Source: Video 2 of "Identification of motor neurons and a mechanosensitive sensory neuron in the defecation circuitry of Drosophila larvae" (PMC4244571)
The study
The authors film gut movements in living third-instar Drosophila larvae and use genetic tools to activate, silence or image candidate neurons, asking what part each plays in defecation.

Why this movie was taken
It tests direct activation of neurons labelled by HGN1-Gal4, whose cell bodies lie in the terminal segments of the ventral nerve cord. These neurons express channelrhodopsin-2 (ChR2), a cation channel opened by blue light; larvae in this assay were fed retinal, which ChR2 needs. One larva lies ventral side up on a slide. The green signal is described as autofluorescence of internal organs and food debris in the gut, not a neuron marker; since blue light excites it, overall brightness probably follows the illumination (our inference). The yellow and red colours are not explained. Single panel; the red clock, probably h:min:s, runs from 00:00:00 to 00:02:48. No scale bar; the exact light schedule is not given.

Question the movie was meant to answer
Does the gut or its contents move differently when blue light is applied, and if so where and how soon?

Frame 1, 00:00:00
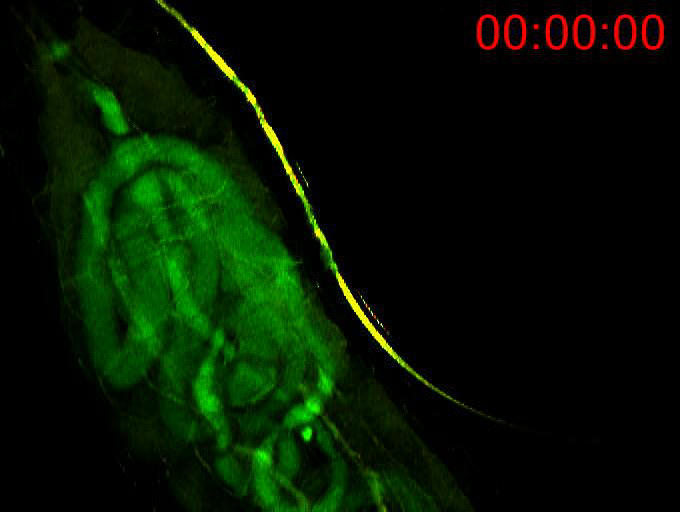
The larval gut is a muscle-wrapped epithelial tube coiled in the body cavity. Food is digested in the midgut, and residue then enters the hindgut, where circular muscle squeezes it toward the rectum and the anal opening. Visceral muscle can contract rhythmically by itself, but expulsion requires hindgut contraction to be coordinated with opening of the anal sphincter. Neurons in the terminal ventral nerve cord are well placed to command this. Here, blue light should open ChR2, letting cations in to depolarise the HGN1 neurons. If these drive hindgut or anal muscle, contents should move soon after illumination.

At clock zero, the gut loops are broad and outlined by autofluorescence of tissue and food. From the large arching loop, a narrower tract runs toward the tapered end of the body, which is probably posterior, making this tract the terminal hindgut and rectum. It holds one bright, elongated stretch, probably residue, separated by a dim segment from a small bright spot near the tip. That gap may be a constricted or empty lumen. No material is visible outside the animal. A single frame cannot show whether peristalsis is under way, and because some excitation is already producing signal, this may not be an unstimulated baseline.

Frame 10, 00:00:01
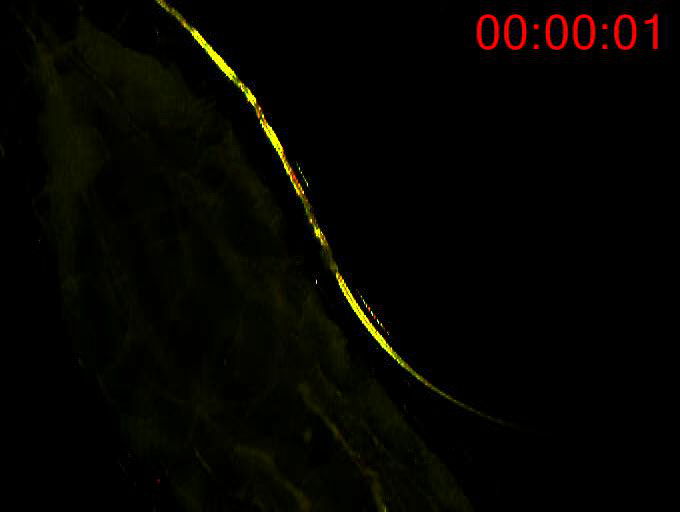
The gut has probably not emptied or changed shape here. Most likely the blue excitation has been cut, taking away the drive on the HGN1 neurons. Autofluorescence fades from midgut loops, hindgut residue and surrounding organs together within about a second, while the body wall keeps its outline and position. Expulsion would clear the terminal hindgut first and leave material outside the anus, and none is seen; bleaching would rarely be so fast and complete.

In other preparations, ChR2 closes within tens of milliseconds of darkness, so these neurons should now be returning toward rest, although muscle contraction could outlast them briefly. Before the dimming, the rectal residue and gut loops held their places, so the short lit period produced no visible propulsion. This supports the earlier caution that clock zero was not an unstimulated baseline. The dark period may serve as one, but with the gut nearly invisible, weak peristalsis could go undetected.

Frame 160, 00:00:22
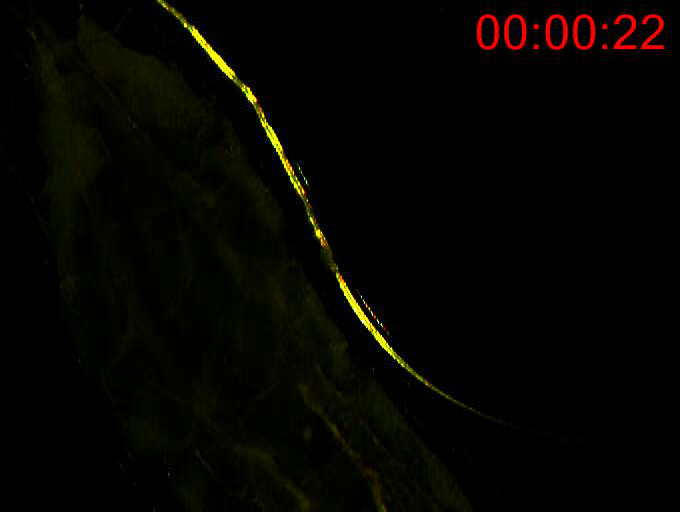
The larva stays at rest through about twenty seconds of continued dimness, with no visible contraction of the body wall and no material appearing outside it. Faint, thread-like internal structures, probably air-filled tracheae that reflect the remaining light, also hold their places, so neither locomotor waves nor a strong whole-gut movement seems to be shifting the viscera.

If the blue light is indeed off, ChR2 should have been closed throughout, and the HGN1 neurons are probably firing only at whatever rate their normal inputs set. The stillness is consistent with little command for expulsion, but it does not prove that the hindgut is quiet: the residue and gut loops have too little autofluorescence to follow, and visceral muscle could be making small contractions of its own. The still body does help as a reference, because gut movement after light returns would be less easily blamed on the larva shifting.

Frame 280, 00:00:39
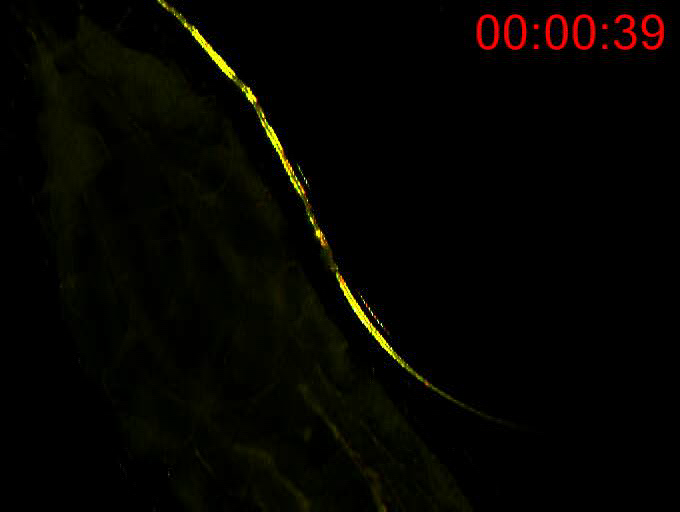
The larva goes on resting without a detectable expulsion for another seventeen seconds or so. The body wall and the thread-like, probably tracheal, structures keep their positions, and no material appears outside the animal. If blue light is still off, as the persistently weak gut autofluorescence suggests, ChR2 remains closed and adds no depolarising drive to the HGN1 neurons.

Faint curved outlines among the viscera vary slightly in position and clarity. Spontaneous contractions of visceral muscle could gently shift gut loops or Malpighian tubules in this way, but the changes are too close to the noise in this dim image to count as peristalsis. The longer quiet period makes a frequent, large, whole-body movement less likely as a background behaviour, which strengthens the body wall as a reference. It says little about the terminal hindgut, whose residue still cannot be followed.

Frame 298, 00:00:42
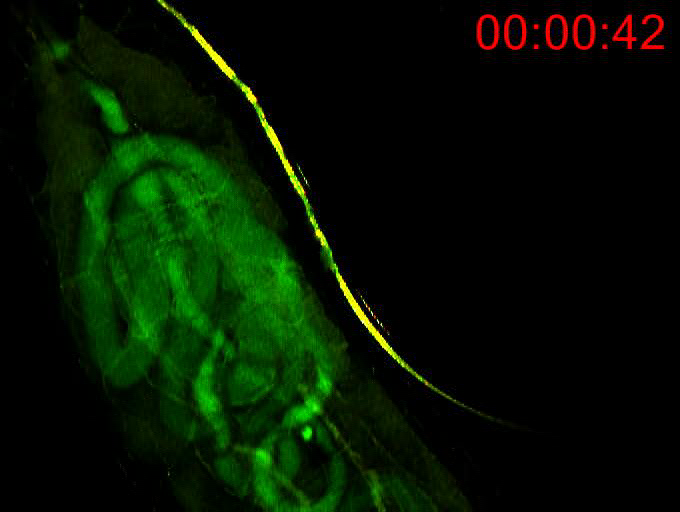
The HGN1 neurons are probably being driven again: gut, residue and organ autofluorescence all return between clock 39 and 40, as expected if blue light has come back and reopened ChR2. In other preparations ChR2 depolarises neurons within milliseconds, yet the hindgut shows no visible response over about two seconds. The elongated residue, the dim segment beyond it and the small bright spot near the tip hold their positions, the midgut loops keep their outlines, and nothing appears outside the anus.

The same residue arrangement was described at clock zero, so the dark period brought no obvious net emptying, although small contractions that reversed would have gone unseen. The lack of early movement argues against an immediate, twitch-like expulsion. Slow visceral muscle may need sustained firing to build tension, or the anal sphincter may still be closed. Weak light reaching the neurons is another possibility. With the body wall still, the residue can now be followed as illumination continues.

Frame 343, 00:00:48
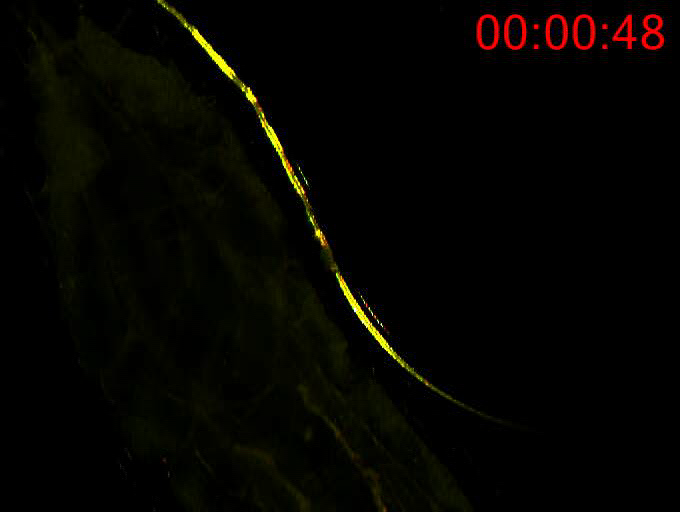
The terminal hindgut now contracts locally, beginning about three seconds after light returned, and moves its contents toward the anus without visibly expelling them. The elongated residue narrows and stretches from about clock 43 to 44. By 45, five seconds into the light, its middle has cleared, leaving a small plug beside the arching loop and a larger patch near the tip, so circular muscle has probably squeezed material into the rectum. At 46 to 47 the emptied stretch refills as the tip patch shrinks. The wall probably relaxed and let material flow back from a rectum whose sphincter stayed shut, although some refilling from upstream is possible.

The midgut loops and body wall hold still, so this is not whole-body squeezing. The delay fits HGN1 neurons recruiting slow visceral muscle, but a spontaneous contraction could coincide with one light period. By 48 autofluorescence has dropped everywhere; blue light is probably off again, closing ChR2 and hiding any further hindgut movement.

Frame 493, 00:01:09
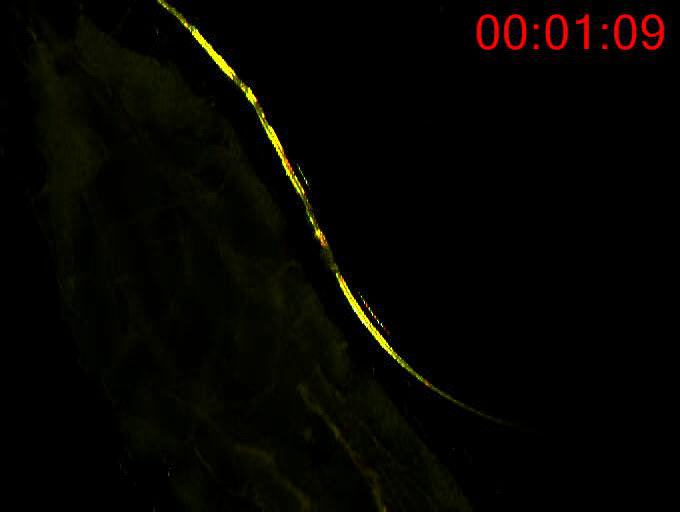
The larva returns to rest for about twenty-one seconds, and the hindgut contraction seen in the last light period is not followed by any visible delayed expulsion: the body wall keeps its outline and no material appears outside the anus. Autofluorescence stays weak throughout, so blue light is probably still off, with ChR2 closed and the HGN1 neurons without added drive.

Faint curved outlines among the viscera again vary slightly, no more than in the earlier dark period, so they cannot be read as peristalsis. The terminal hindgut's residue is too dim to follow, which leaves open whether its contractions stopped with the light or continued unseen.

This pause probably lets the muscle relax and ChR2 recover; in other preparations, the channel regains responsiveness over seconds in darkness after desensitising. If the hindgut contracts again at a similar delay when light returns, a chance spontaneous contraction becomes a weaker explanation.

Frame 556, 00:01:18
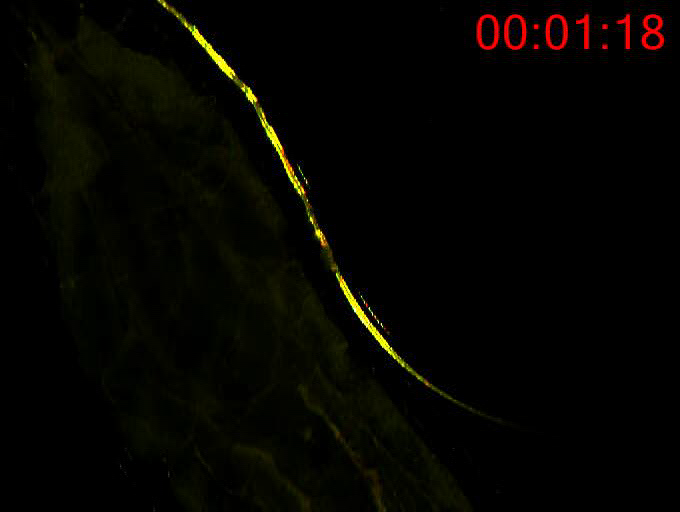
The larva stays at rest for another nine seconds, with no visible change in the body wall or the probable tracheae and nothing expelled from the anus. Gut autofluorescence remains weak, so blue light is probably still off and the HGN1 neurons are receiving no ChR2 current. The faint visceral outlines vary only from moment to moment without a lasting or directed shift, so they show no peristaltic wave.

About thirty seconds have now passed since the light apparently went off. A neurally triggered expulsion that was merely slow to finish would probably have left material outside by now, so the earlier contraction seems to have ended without emptying the rectum. Small hindgut contractions remain possible, because the residue is too dim to follow. The dark periods therefore control for expulsion and body movement, but not for spontaneous hindgut activity.

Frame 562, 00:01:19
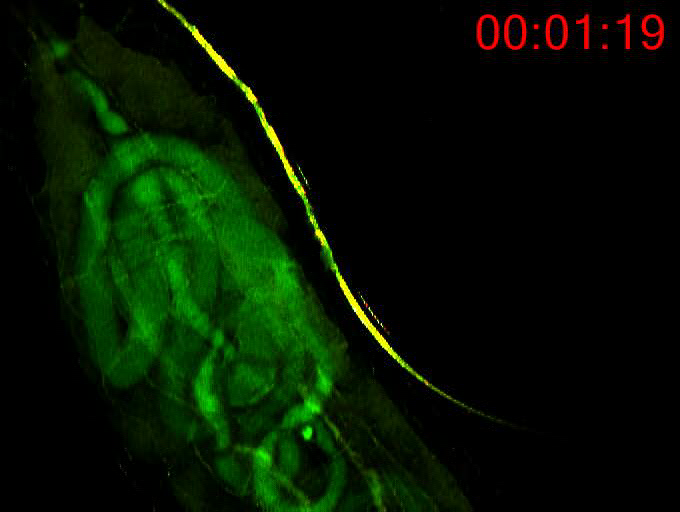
The HGN1 neurons are probably entering a second observed period of ChR2 drive: autofluorescence returns across gut loops, organs and terminal hindgut together within a fraction of a second, as expected from restored blue light rather than from contents moving into these regions.

The hindgut still holds a load beside the arching loop, with a dim segment separating it from the small spot near the tip. The earlier squeeze therefore did not empty it. Yet the load has not gone back to the single compact mass seen before that squeeze: a rounded plug now joins a longer, thinner strand through a slight neck. The middle is fuller than when the last light ended, so material kept moving or the wall kept relaxing in the dark. The neck may reflect uneven circular-muscle tone or simply uneven packing.

With the light only just back, the absence of visible propulsion is uninformative about the neurons' effect. The last contraction took about three seconds to begin and five to clear the middle, so a similar delay now would strengthen the case that HGN1 activity drives it.

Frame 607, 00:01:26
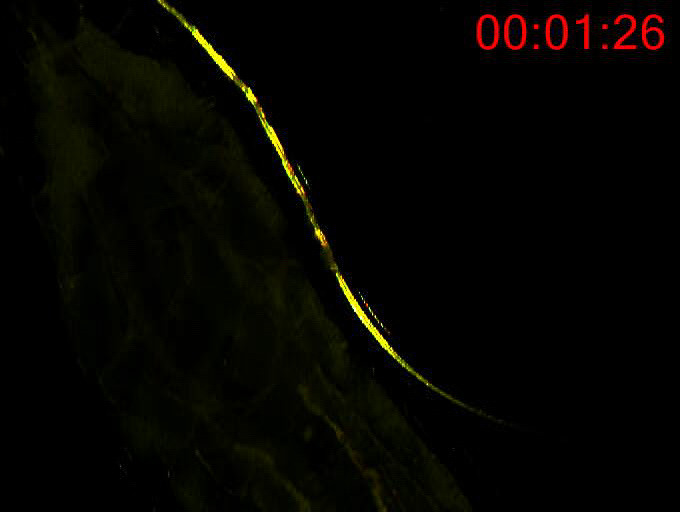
The terminal hindgut contracts again, at nearly the same delay after light returned as before, so HGN1 drive now explains the movement better than chance does. The residue keeps its place through clock 1:21, stretches thinly toward the anus by 1:22, and by 1:23 has cleared from the middle, leaving a rounded plug beside the arching loop and a broader patch near the tip. Circular muscle has probably pinched the tract between them, pushing part of the load into the rectum. The midgut loops and body wall hold still, so the squeeze is confined to the hindgut.

The contraction then starts to reverse while the light is still on: between 1:24 and 1:25 the tip patch shrinks and a faint strand spreads back from it toward the plug. The wall is probably relaxing and material flowing back, as in the first squeeze. Nothing is seen leaving the anus, so the sphincter probably stayed shut or opened too little. Autofluorescence is lost at about 1:25, after some six seconds of light and before refilling is complete. Two matched responses still do not exclude a ChR2-independent reaction to blue light, or a spontaneous rhythm hidden in darkness.

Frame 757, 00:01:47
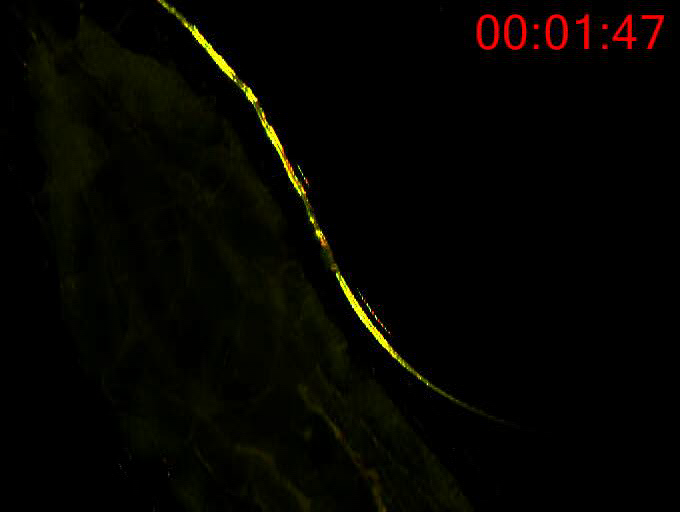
The larva rests through another twenty-one seconds or so of apparent darkness, with no visible body-wall movement and nothing expelled. Gut autofluorescence stays weak throughout, so ChR2 is probably closed and the HGN1 neurons are back to their normal inputs. Faint visceral outlines only flicker, with no directed shift.

This pause matters because the light went off while the hindgut was only beginning to relax, with its middle thinly refilled and some material still near the anus. That material did not emerge afterwards, so a rectum that had just received contents did not go on to complete a visible expulsion once the drive was removed. The sphincter probably stayed closed, and the hindgut muscle probably went on relaxing, but the residue is too dim to confirm this. Its position when light returns will be the test: a fuller, rejoined strand would point to relaxation continuing in the dark, whereas a persistent gap would suggest a second constriction.

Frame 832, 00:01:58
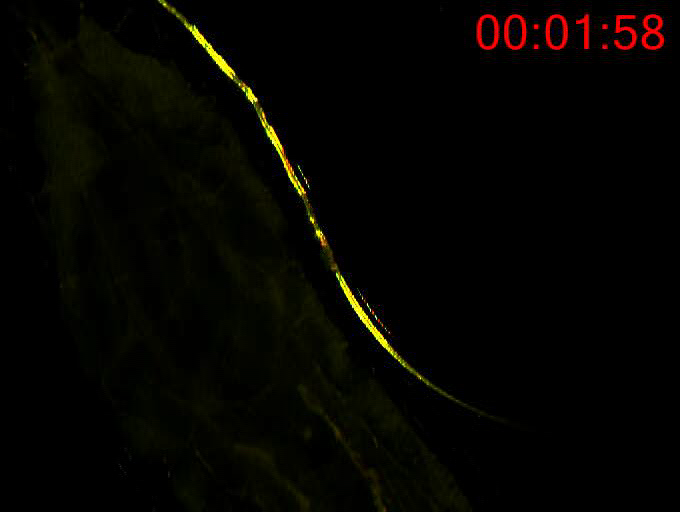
The larva stays at rest for another eleven seconds, with the body wall and the probable tracheae holding their positions and nothing emerging from the anus. Gut autofluorescence remains weak, so blue light is probably still off and ChR2 is adding no drive to the HGN1 neurons. Faint curved outlines among the viscera, perhaps gut loops or Malpighian tubules, blur slightly without a lasting or directed shift. Small visceral contractions could do this, but no peristaltic wave can be read from it.

Just over thirty seconds have passed since the light went off as the second squeeze was starting to relax, and there is still no visible late expulsion. As after the first squeeze, hindgut contraction alone apparently did not lead to emptying, probably because the anal sphincter stayed closed. Whether the residue has finished rejoining remains untested until it can be seen again.

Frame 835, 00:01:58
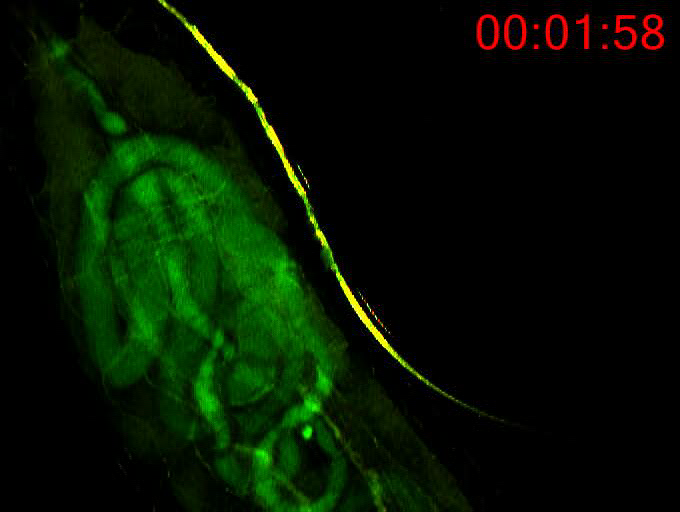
The HGN1 neurons are probably entering a third period of ChR2 drive, since autofluorescence returns in gut, organs and hindgut residue together within a second, while the loops and body wall keep their positions.

The test left open by the dark period now has an answer: the hindgut's load has rejoined. A rounded plug beside the arching loop connects through a neck to an elongated strand that reaches toward the small spot near the tip. The strand is fuller than when the last light ended, so the refilling that had begun then went on in the dark, probably as the wall relaxed and rectal contents flowed back, though some supply from upstream is possible. The middle is still thinner than when the second period began, so repeated squeezing seems to be spreading the load rather than returning it exactly to its start. With nothing outside the anus, a closed sphincter remains the likeliest reason.

Light has returned about every 39 seconds, so a hidden spontaneous rhythm would need to match that timing. It is too early to expect another squeeze; the earlier ones took about three seconds to begin and four to five to clear the middle.

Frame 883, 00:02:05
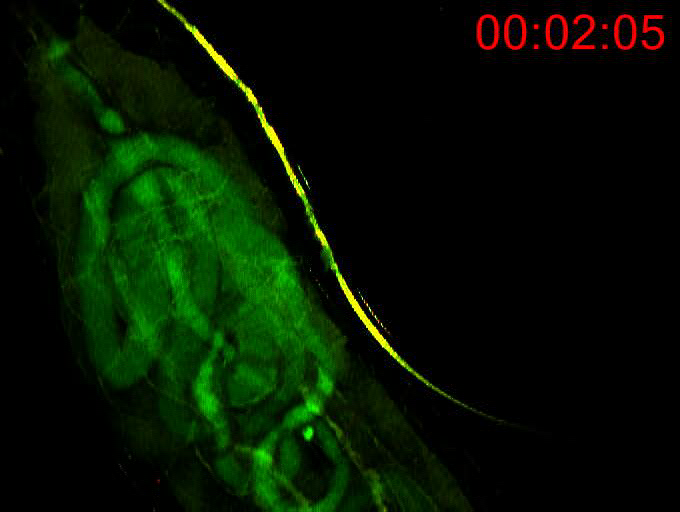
The terminal hindgut completes a third squeeze after blue light returned, and again starts to relax before the light ends. The residue holds its place until about clock 2:00. At 2:01 to 2:02 the plug beside the arching loop lengthens toward the anus and becomes a thin, uneven strand, and by 2:03 its middle has cleared, leaving a plug beside the loop and a larger patch near the tip. Circular muscle has probably pushed part of the load into the rectum again. From 2:04 to 2:05 material reappears behind the tip patch, which shrinks as a thin strand reaches back toward the plug. This fits backflow from a rectum whose sphincter stayed shut; nothing is seen outside the anus.

Autofluorescence is still strong during refilling, so the wall relaxes without needing darkness, as in the first two squeezes. The response is therefore a brief contraction rather than a sustained clamp, perhaps because ChR2 desensitises or the visceral muscle contracts in cycles.

Three similarly delayed squeezes, with midgut loops and body wall still, strengthen the link to light; only a ChR2-lacking or retinal-free larva could exclude a direct light response.

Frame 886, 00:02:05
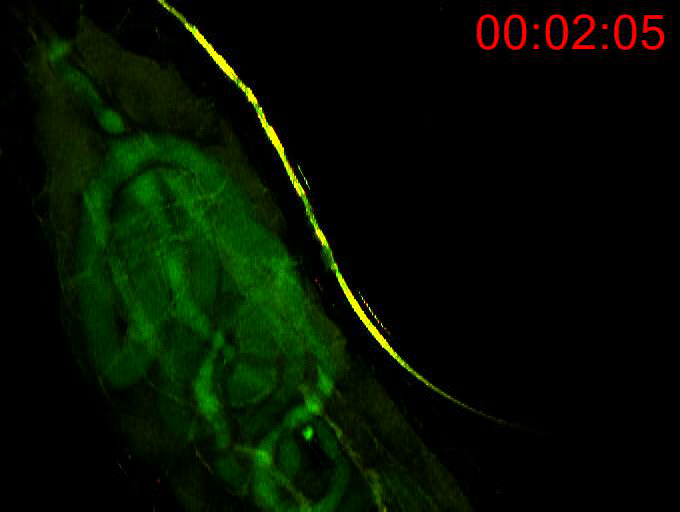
The HGN1 neurons are probably losing their ChR2 drive as the third light period ends, after about seven seconds. Autofluorescence weakens together in the midgut loops, other organs and hindgut residue within the same clock second, while every structure keeps its outline, so the fading reflects falling excitation rather than contents leaving.

The terminal hindgut enters this dimming already relaxed: its residue again runs from the rounded plug beside the arching loop through a refilled middle toward the small patch near the tip. This order supports the earlier reading that the squeeze reversed before the light went off, so withdrawal of ChR2 current is unlikely to have caused the relaxation.

Nothing lies outside the anus. The cycle therefore moved the load back and forth without visibly expelling it, probably because the sphincter stayed closed; hindgut contraction and sphincter opening may need separate or better-coordinated commands.

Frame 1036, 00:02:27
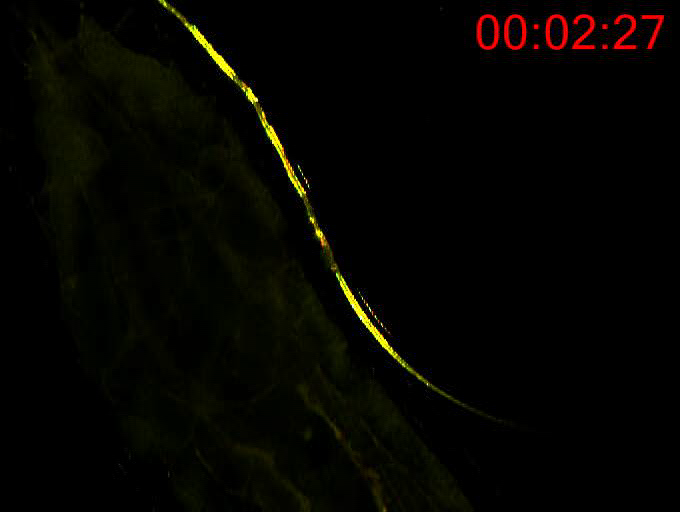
The larva is at rest again through about twenty-two seconds of another apparent dark period, with the body wall and probable tracheae holding their positions and nothing emerging from the anus. Gut autofluorescence is lost within clock 2:05 and stays weak, so blue light is probably off, ChR2 closed and the HGN1 neurons back to their normal inputs. The faint visceral outlines waver without a lasting shift, too little to call peristalsis.

The hindgut entered this darkness already relaxing, as it did after the first two squeezes. None of the three has been followed by visible delayed expulsion, so each contraction seems to run its course and leave the load inside, probably behind a closed sphincter. Small spontaneous hindgut contractions remain undetectable in this dim tissue, so the next light period is needed to show where the load has settled and whether the delayed squeeze repeats.

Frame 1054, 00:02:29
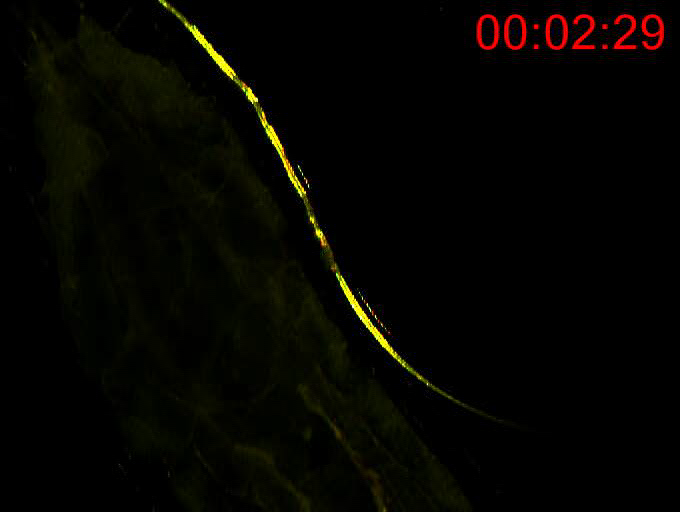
The larva stays at rest over these two seconds, with no visible change: the body wall and probable tracheae hold their positions, gut autofluorescence remains weak, and nothing emerges from the anus. Blue light is therefore probably still off, leaving ChR2 closed and the HGN1 neurons without added drive.

About twenty-four seconds into this dark period, the body remains a steady reference for the next light period, but the hindgut residue is too dim to show whether its muscle is quiet or making small spontaneous contractions.

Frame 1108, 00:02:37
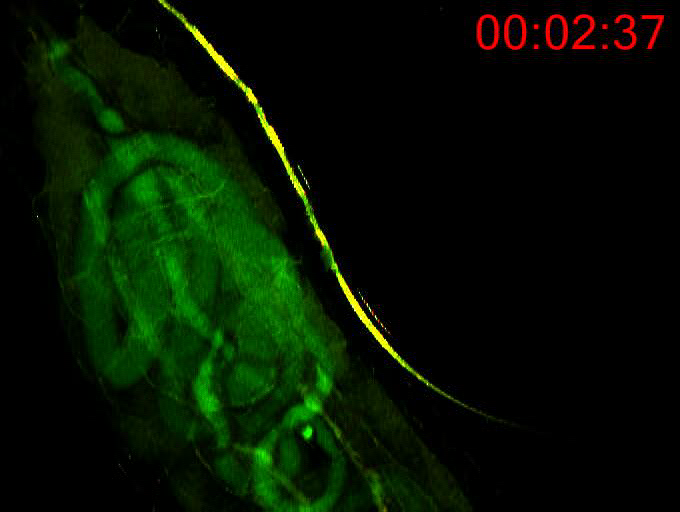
The HGN1 neurons are probably receiving ChR2 drive again, but the terminal hindgut has not yet repeated its squeeze. Autofluorescence returns at clock 2:29 and stays as strong as in earlier periods, yet through 2:37 the residue holds its place, running from the plug beside the arching loop through an elongated middle toward the patch near the tip. The middle does not clear as it did within four to five seconds before. The midgut loops and body wall also hold still, and nothing leaves the anus.

Light came back about 31 seconds after its previous return, rather than 39, so this period followed a shorter dark rest of about 24 seconds instead of 31 to 32. ChR2 may be less recovered from desensitisation, or the visceral muscle may still be refractory or fatigued. Eight seconds of light without a squeeze weakens a fixed three-second delay, and a spontaneous rhythm deserves more weight again. With the light still on, a later response remains possible.

